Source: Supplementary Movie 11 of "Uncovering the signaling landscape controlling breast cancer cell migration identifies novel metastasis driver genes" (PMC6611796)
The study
The authors use siRNA to knock down cell signalling genes, one at a time, in two highly motile human triple-negative breast cancer cell lines, Hs578T and MDA-MB-231, and test what each gene does in cell migration, using track assays on fixed plates and live imaging.

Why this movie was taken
It is part of the live single-cell migration assay that followed the screen. It shows Hs578T cells treated with a pool of four siRNAs against BUD31, a core splicing factor; a mock-transfected control was filmed separately. The cells stably express GFP, shown here in grey, which makes whole cells visible for tracking. About 65 h after transfection they were re-seeded on fibronectin-coated glass in full medium. Single panel, wide-field microscope, 20x objective, 2x2 stitched fields, one frame every 12 min for about 12 h (63 frames), played at 10 frames per second. No clock or scale bar is printed.

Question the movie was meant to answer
How do individual Hs578T cells move, if at all, over these hours when BUD31 is knocked down?

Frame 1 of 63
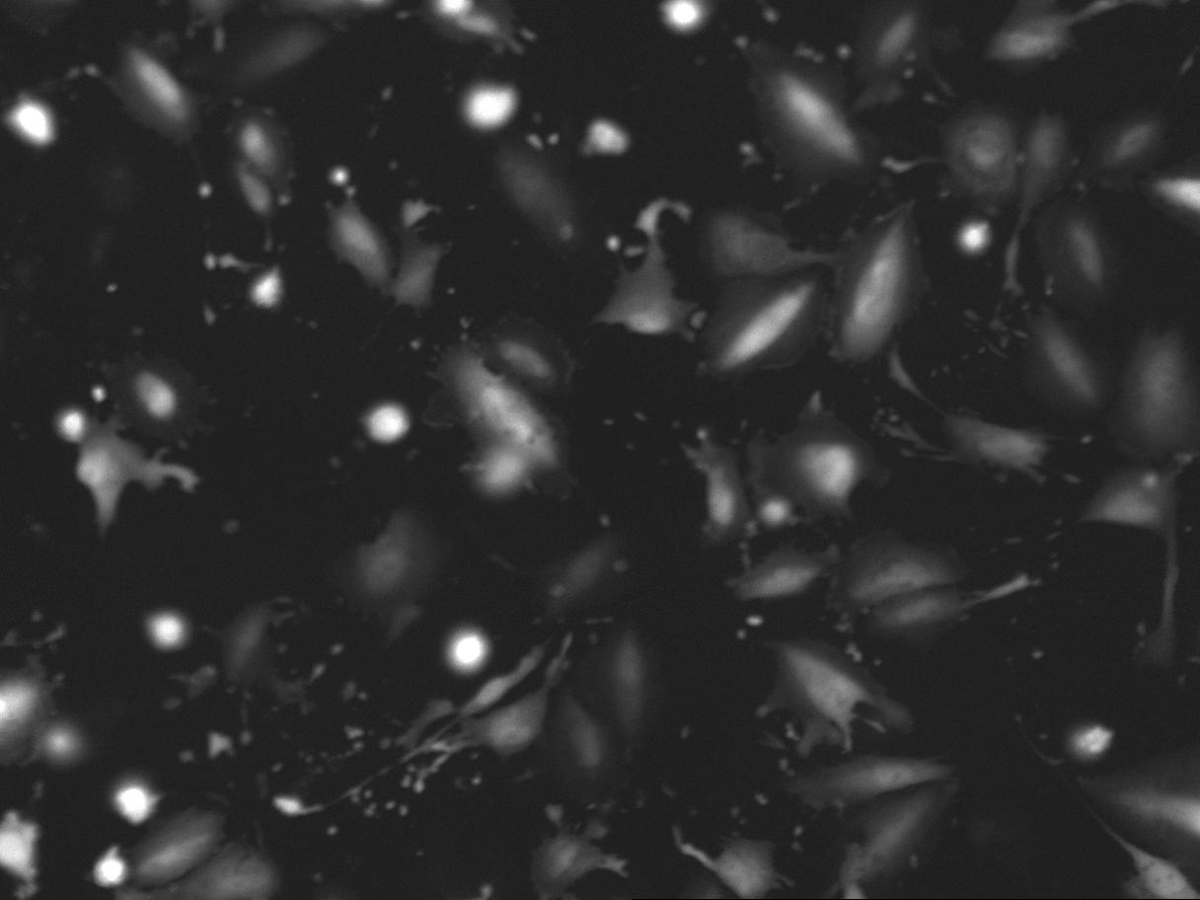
Hs578T cells are mesenchymal breast cancer cells that normally crawl singly: actin polymerisation pushes out a thin lamella, integrins grip the fibronectin beneath it, and actomyosin contraction pulls the body forward and frees the rear. Sustaining this takes a steady supply of adhesion, cytoskeletal and signalling proteins, whose pre-mRNAs must be spliced. BUD31 is a core splicing factor, so about 65 h of knockdown could slow migration by starving this machinery, but could also harm the cells more generally. The movie tests how far each cell still travels.

At the start, most cells are attached and spread, so they can still bind the substrate. Many are spindle-shaped or oval, with a thick, GFP-rich centre and a dim thin margin. Others look strained: some are branched or drawn into long thin tails, as if the rear or old protrusions have not let go. Scattered small fragments, some in rows beside these processes, are probably membrane left by retracting tails or debris from dying cells. The compact, very bright round cells could be dying, in mitosis or poorly attached; GFP looks brighter in any rounded, thicker cell, so one frame cannot separate these. Nor can it show movement: elongated shape suggests polarity, not speed.

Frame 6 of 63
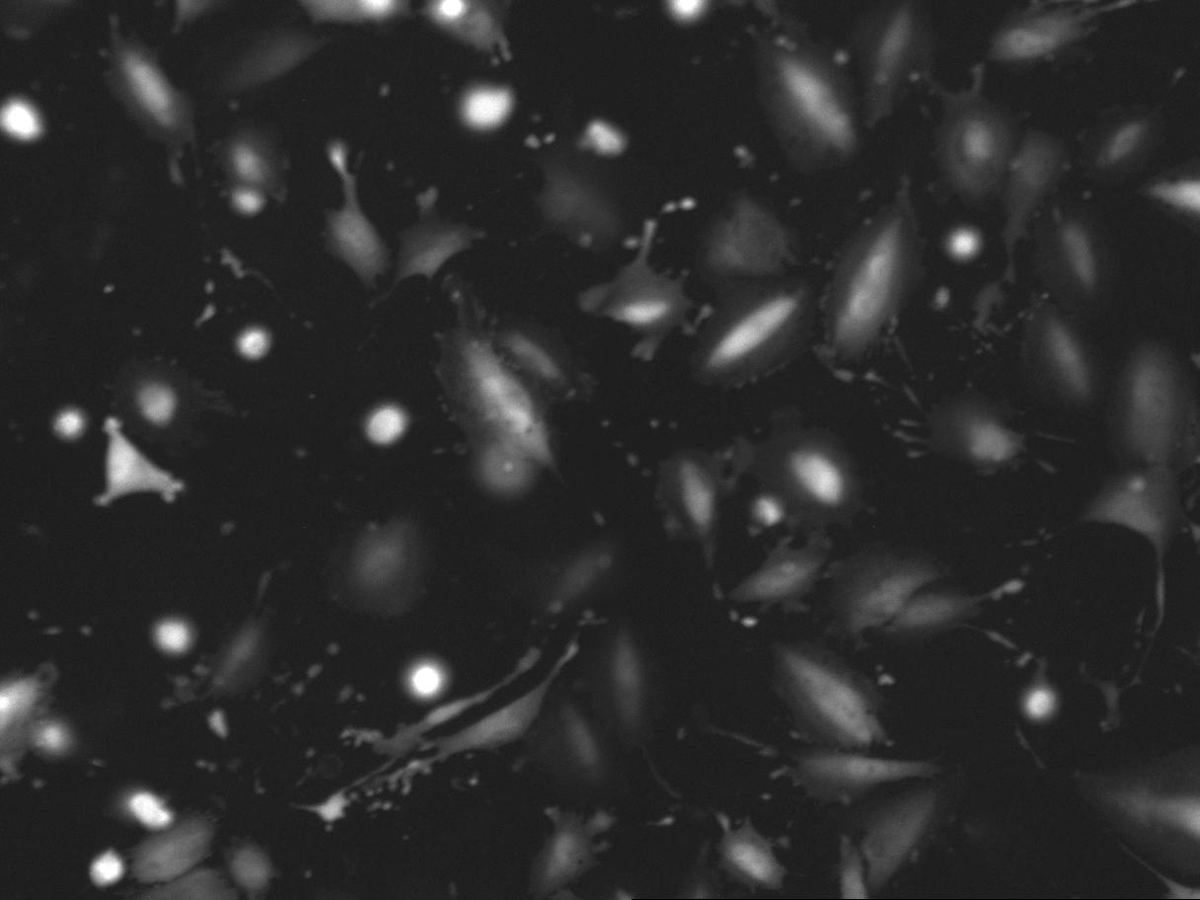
Over this first hour the cells keep remodelling their edges but gain little ground, so the actin machinery is running without producing much net travel. Many spindle-shaped cell bodies stay within a fraction of their own length of where they began. Meanwhile one cell pushes out a thin process with a swollen tip, and its neighbour spreads sideways. A branched cell beside a round one draws in its long arm stepwise and ends as a compact, brighter triangle; the brightening fits thickening as it contracts. Another elongated cell pulls back its tail and rounds up amid radiating thin fibres, leaving beads along the old path, which supports retracting tails as one source of the fragments.

Contractility therefore persists. Protrusions are probably not stabilised by adhesion long enough to pull the body forward, though without the control this cannot be pinned on BUD31 loss. Most bright round cells stay round, and several shift position without spreading, suggesting weak attachment rather than crawling; none visibly divides.

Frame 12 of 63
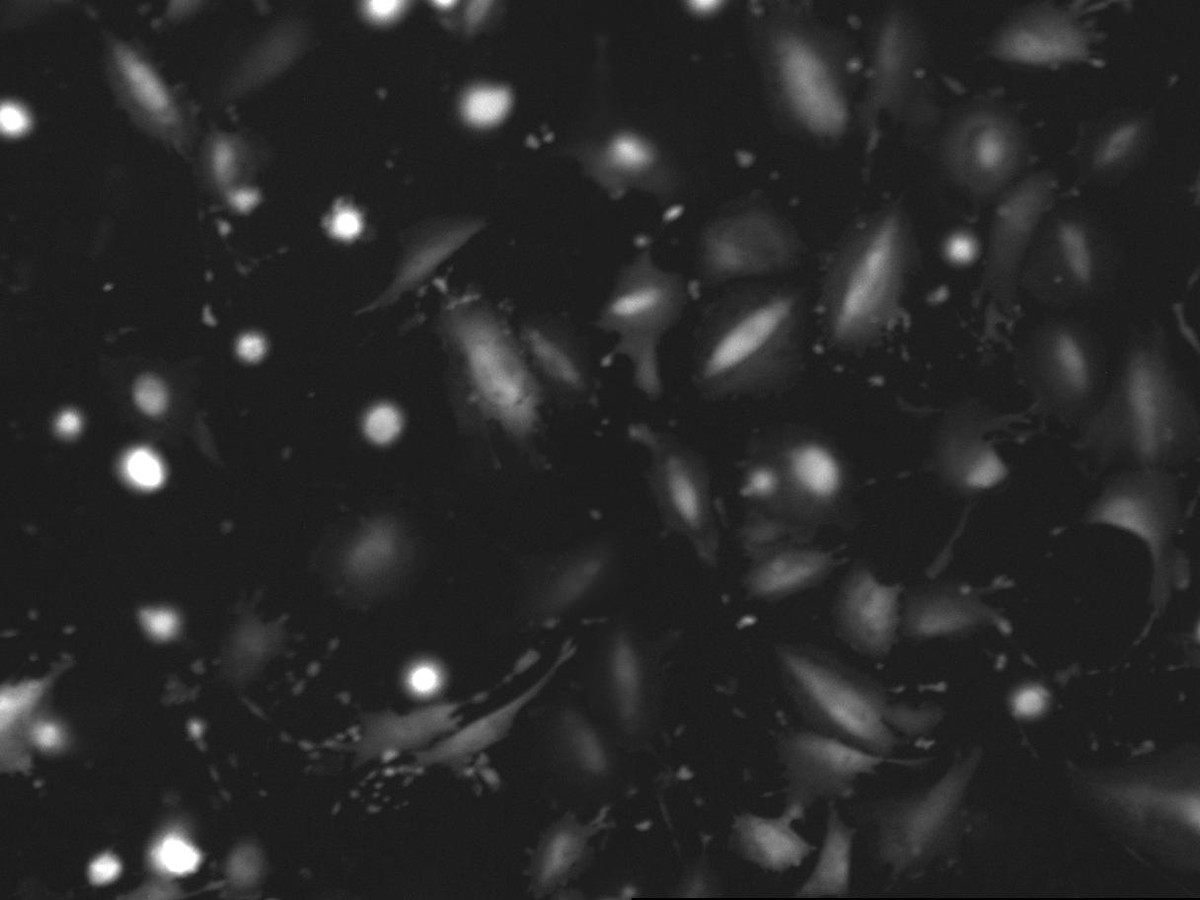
Over these 72 minutes some cells stop adjusting their edges and lose their grip altogether. The compact triangular cell flattens into a bright bar and becomes a sphere within about 24 minutes. The cell with the swollen-tipped process collapses within one 12-minute interval and later has a ragged rim. Cortical actomyosin can round a cell this fast once adhesions let go. Mitotic rounding would do the same, but neither cell has divided. Apoptotic contraction is the main alternative: in ovarian cancer cells, BUD31 knockdown triggers apoptosis (PMC9587234).

Death is probably already under way in one cell. A rounded cell against the broad central cell fades in place, losing most of its signal within about 48 minutes and leaving only a small dot. Soluble GFP escapes this way when the plasma membrane ruptures; floating out of focus is less likely.

Attached cells still use their motility machinery. One small central cell loses its upper arm, leaving a fragment, and extends a new process on the opposite side, so its polarity reverses with little displacement. A long, drawn-out cell pulls in its far end, leaves beads behind and re-spreads as a broad lamella. Most spindle-shaped cells barely advance.

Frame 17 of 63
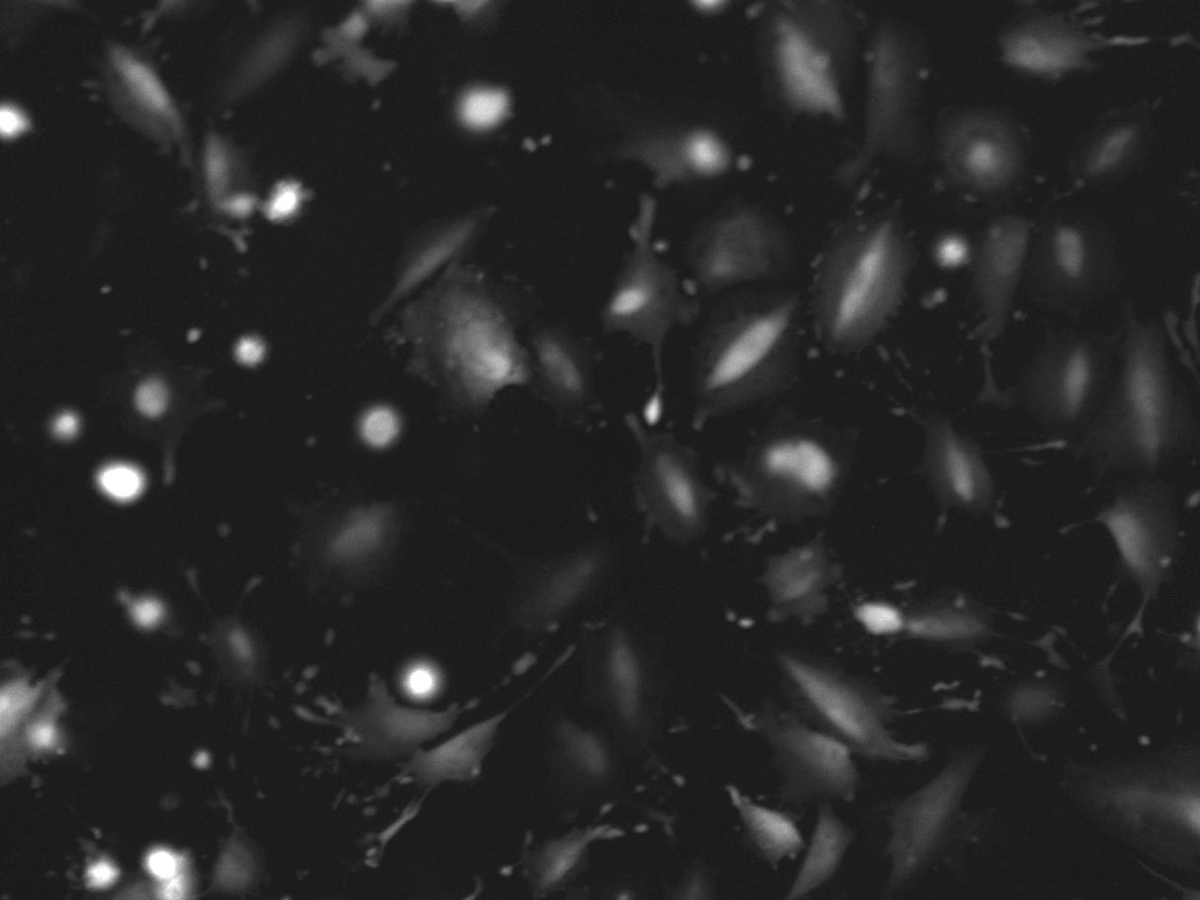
Over this hour the cells keep choosing new directions without committing to one. The small central cell stretches its recently extended lower process into a thread ending in a bright bulb, and then sends another arm out the opposite side. Its body stays almost in place, probably because the competing protrusions pull against each other, or because neither forms adhesions strong enough to carry traction.

Contraction is still working. A ragged-edged cell draws in its lower end and spreads a broad lamella toward its spindle-shaped neighbour, while another retracts its long tail and becomes a spindle. One rounded cell shifts steadily by about its own width, but it is probably being carried: a separate dim, flat cell moved up against it earlier, and the two now advance together. A small sphere is likewise pressed onto a bright spread cell until their outlines merge.

Another attached cell contracts into a bright, compact body within about 36 minutes. For at least one rounded cell the end is terminal: beside the curved cell, a sphere with a thin tether fades in place to a dim, slightly wider disc within 24 minutes. Its thin tether stays sharp, so it has more likely ruptured and leaked its GFP than re-spread or drifted out of focus.

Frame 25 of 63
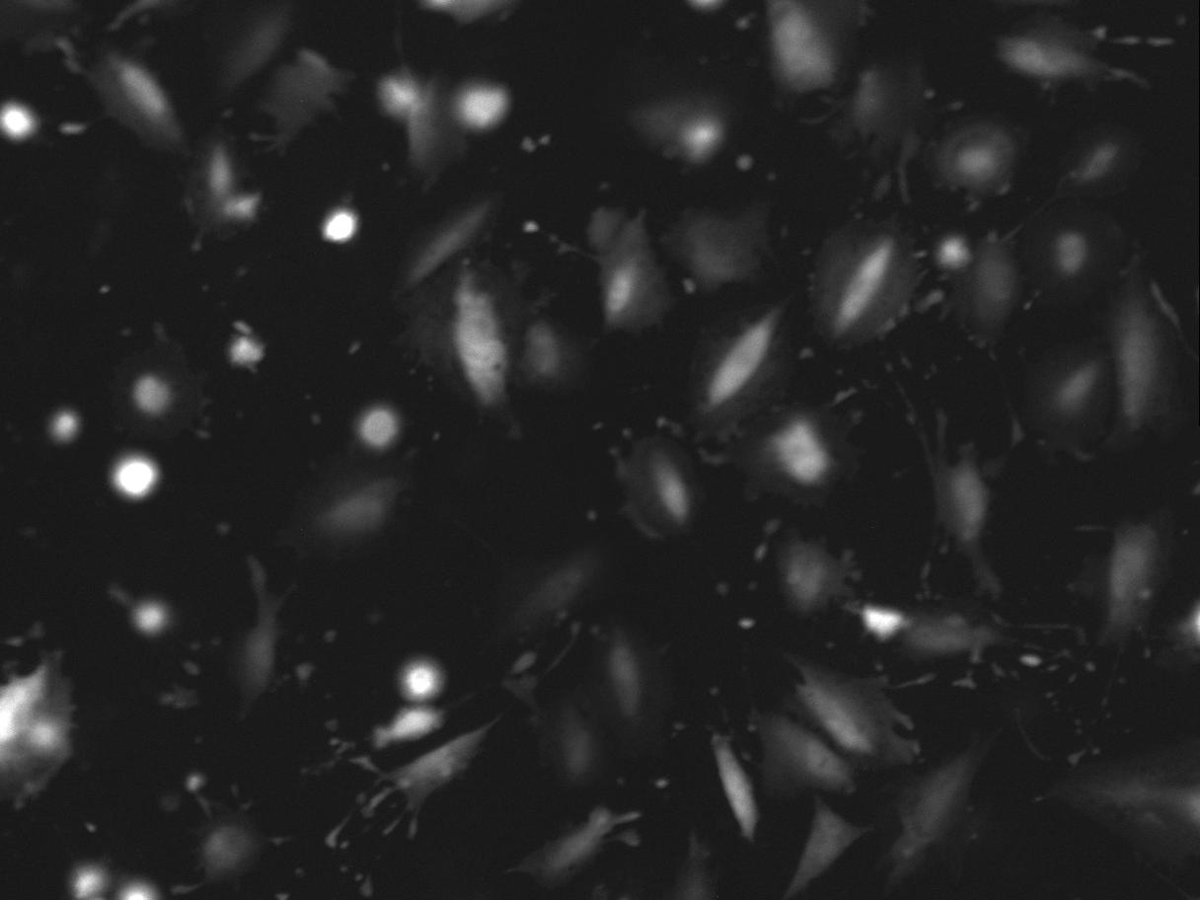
Over these 96 minutes some cells do travel, so the crawling machinery still works, but it acts unevenly across the population. A sphere comes in over the upper edge and moves about two to three of its own widths in roughly an hour, with a flat sheet in front and a thin tail behind. By the end the two are coming apart, and the sheet has its own thick centre, so this is probably a flat cell crawling by its lamella and carrying a rounded, tethered cell with it. Nearby, a branched cell that entered just earlier draws in its arm and re-spreads a short distance away.

Elsewhere contraction reshapes cells without moving them. The small central cell reels in its bulb-tipped lower process, then its upper arm, ending compact almost where it began. The broad cell beside the curved one narrows into a spindle, and a flat cell below a round one shrinks to a bright bar.

The ragged round cell moves away from its neighbour, briefly trailing a point before smoothing into a sphere. That tail suggests a remaining tether, but drift or bleb-driven movement is still possible. A smaller round cell turns irregular with fragments beside it, perhaps dying.

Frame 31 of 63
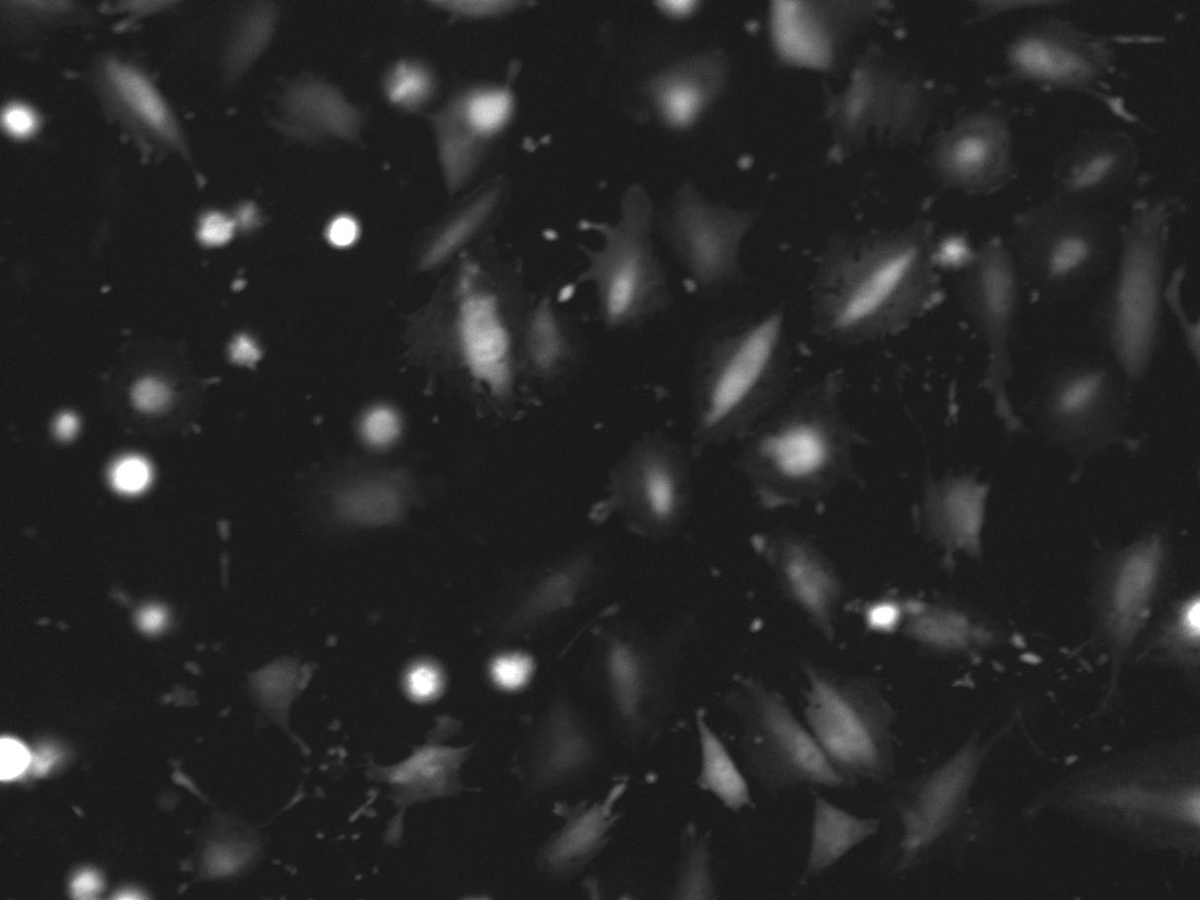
Loss of adhesion now outpaces travel: over these 72 minutes three more attached cells pull themselves into compact bodies, while most spindle-shaped cells stay in place. The shrunken bar below a round cell becomes a sphere within about 24 minutes and then shifts away. The resulting pair of spheres is not a division, since both cells were already separate. A large spread cell at the field's edge holds its shape for an hour, then collapses within 12 minutes. A small spread cell with a bright body at its margin contracts as fast and ends as a sphere, the smaller body still beside it. Fast cortical contraction fits all three, but mitotic entry or early death remains possible.

Travel does not stop altogether: the flat cell near the upper edge leaves behind the sphere it came in with, crawls on, and slides against a second sphere. This supports two cells, one crawling and one passive.

Tail release is visible directly in one thin cell. Its upper process draws out to a thread and breaks, leaving two membrane pieces as the body moves a short way in the opposite direction and extends a new process there. This confirms retracting tails as one source of fragments. Another cell reels in its long processes at both ends and stays put.

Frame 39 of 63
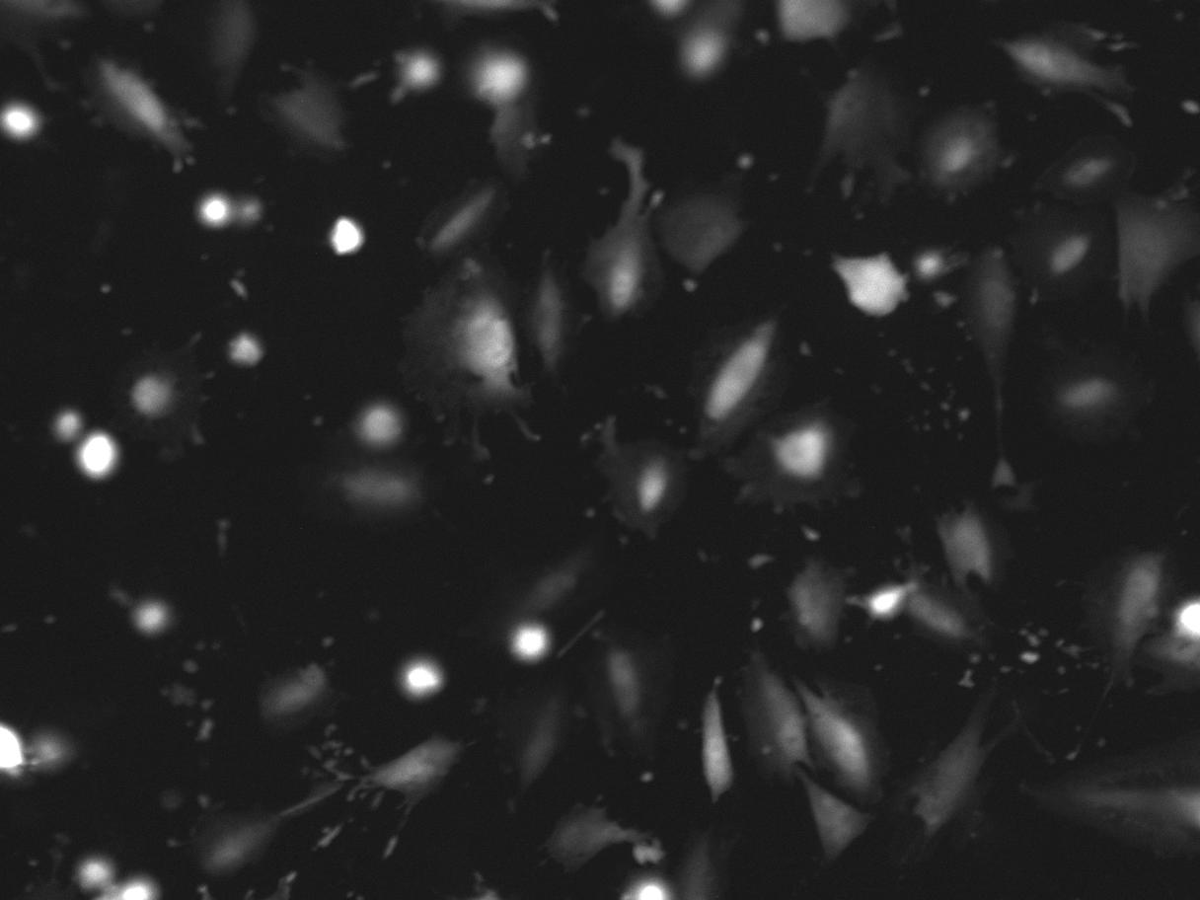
Protrusion again dominates over these 96 minutes, and only one attached cell clearly collapses, so the earlier burst of rounding has not accelerated. The spindle-shaped cell beside a small bright cell keeps its broad thin margin until the last 12 minutes, then draws it in and becomes a compact, angular body. That speed fits sudden adhesion release under actomyosin tension, though early mitotic rounding or death is possible.

Elsewhere, cells reach out without following. A thin cell draws its lower process into a long thread ending in a triangular foot, while its body stays put. Another extends a long upper arm, partly withdraws it, then extends it again. These tips probably grip, but too little traction reaches the body to move it.

A few cells advance about one body width. One bright round cell sprouts pointed processes, so rounding need not be terminal. Two smooth spheres shift without spreading, probably drifting, and no cell clearly divides.

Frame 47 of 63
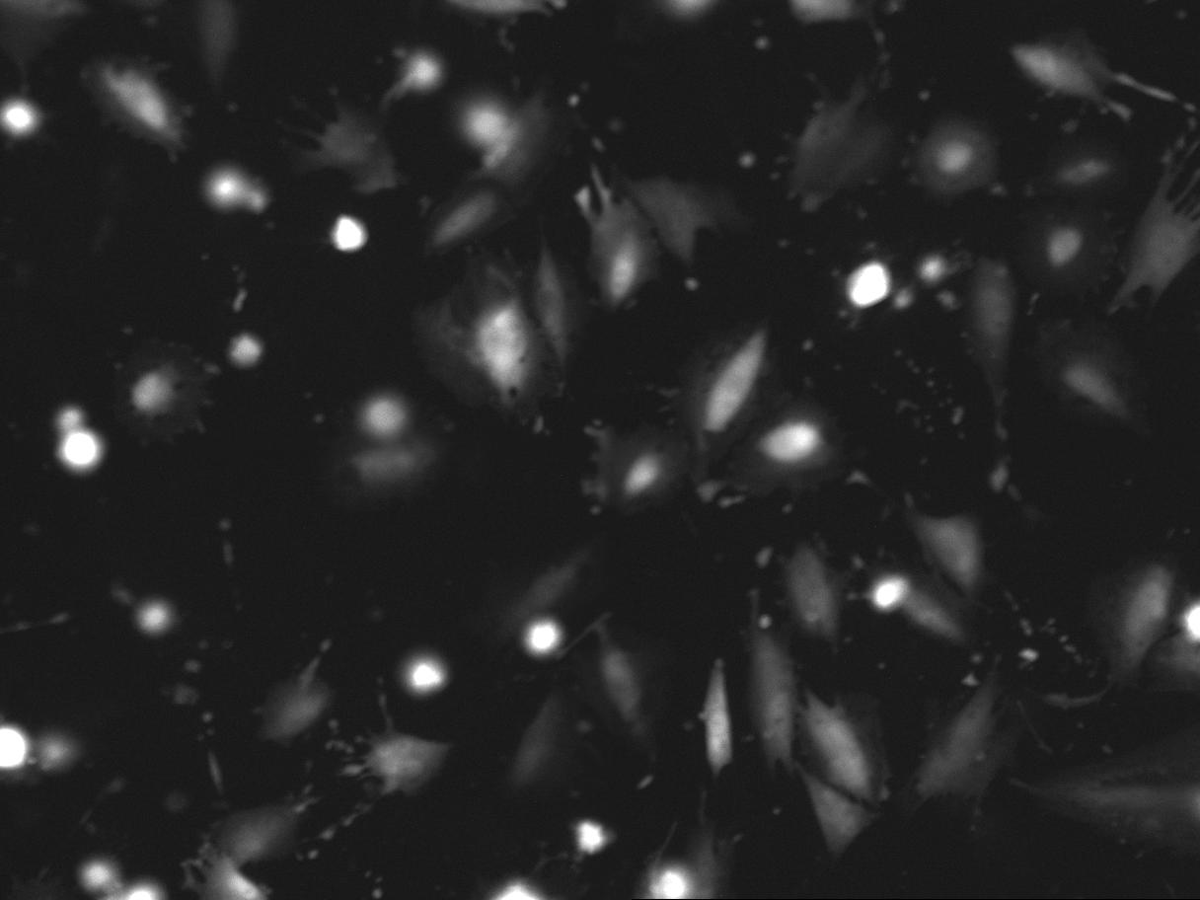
Collapse and stalled crawling continue side by side over these 96 minutes. The compact angular cell finishes rounding into a bright, smooth body within about an hour, so its earlier contraction was the start of full adhesion loss. Near the lower edge, a spread cell keeps its shape for most of the first half, then narrows, brightens and becomes a small compact body within about 24 minutes. Neither divides; mitotic arrest and early death both remain possible. A small bright cell also draws in its pointed processes, so regaining extensions does not guarantee lasting re-spreading.

Attached cells keep contracting without going far. The thin cell's thread becomes beaded near its foot, and the foot changes from a ring to a bright knot, while the body barely shifts. The tip is still connected, so it could be holding, regripping or failing. Another cell withdraws the long process reaching its neighbour and ends ringed by thin fibres. A flat cell near the upper edge does advance about half its length, trailing a spiky fringe, so protrusion and rear release can still combine, but only briefly.

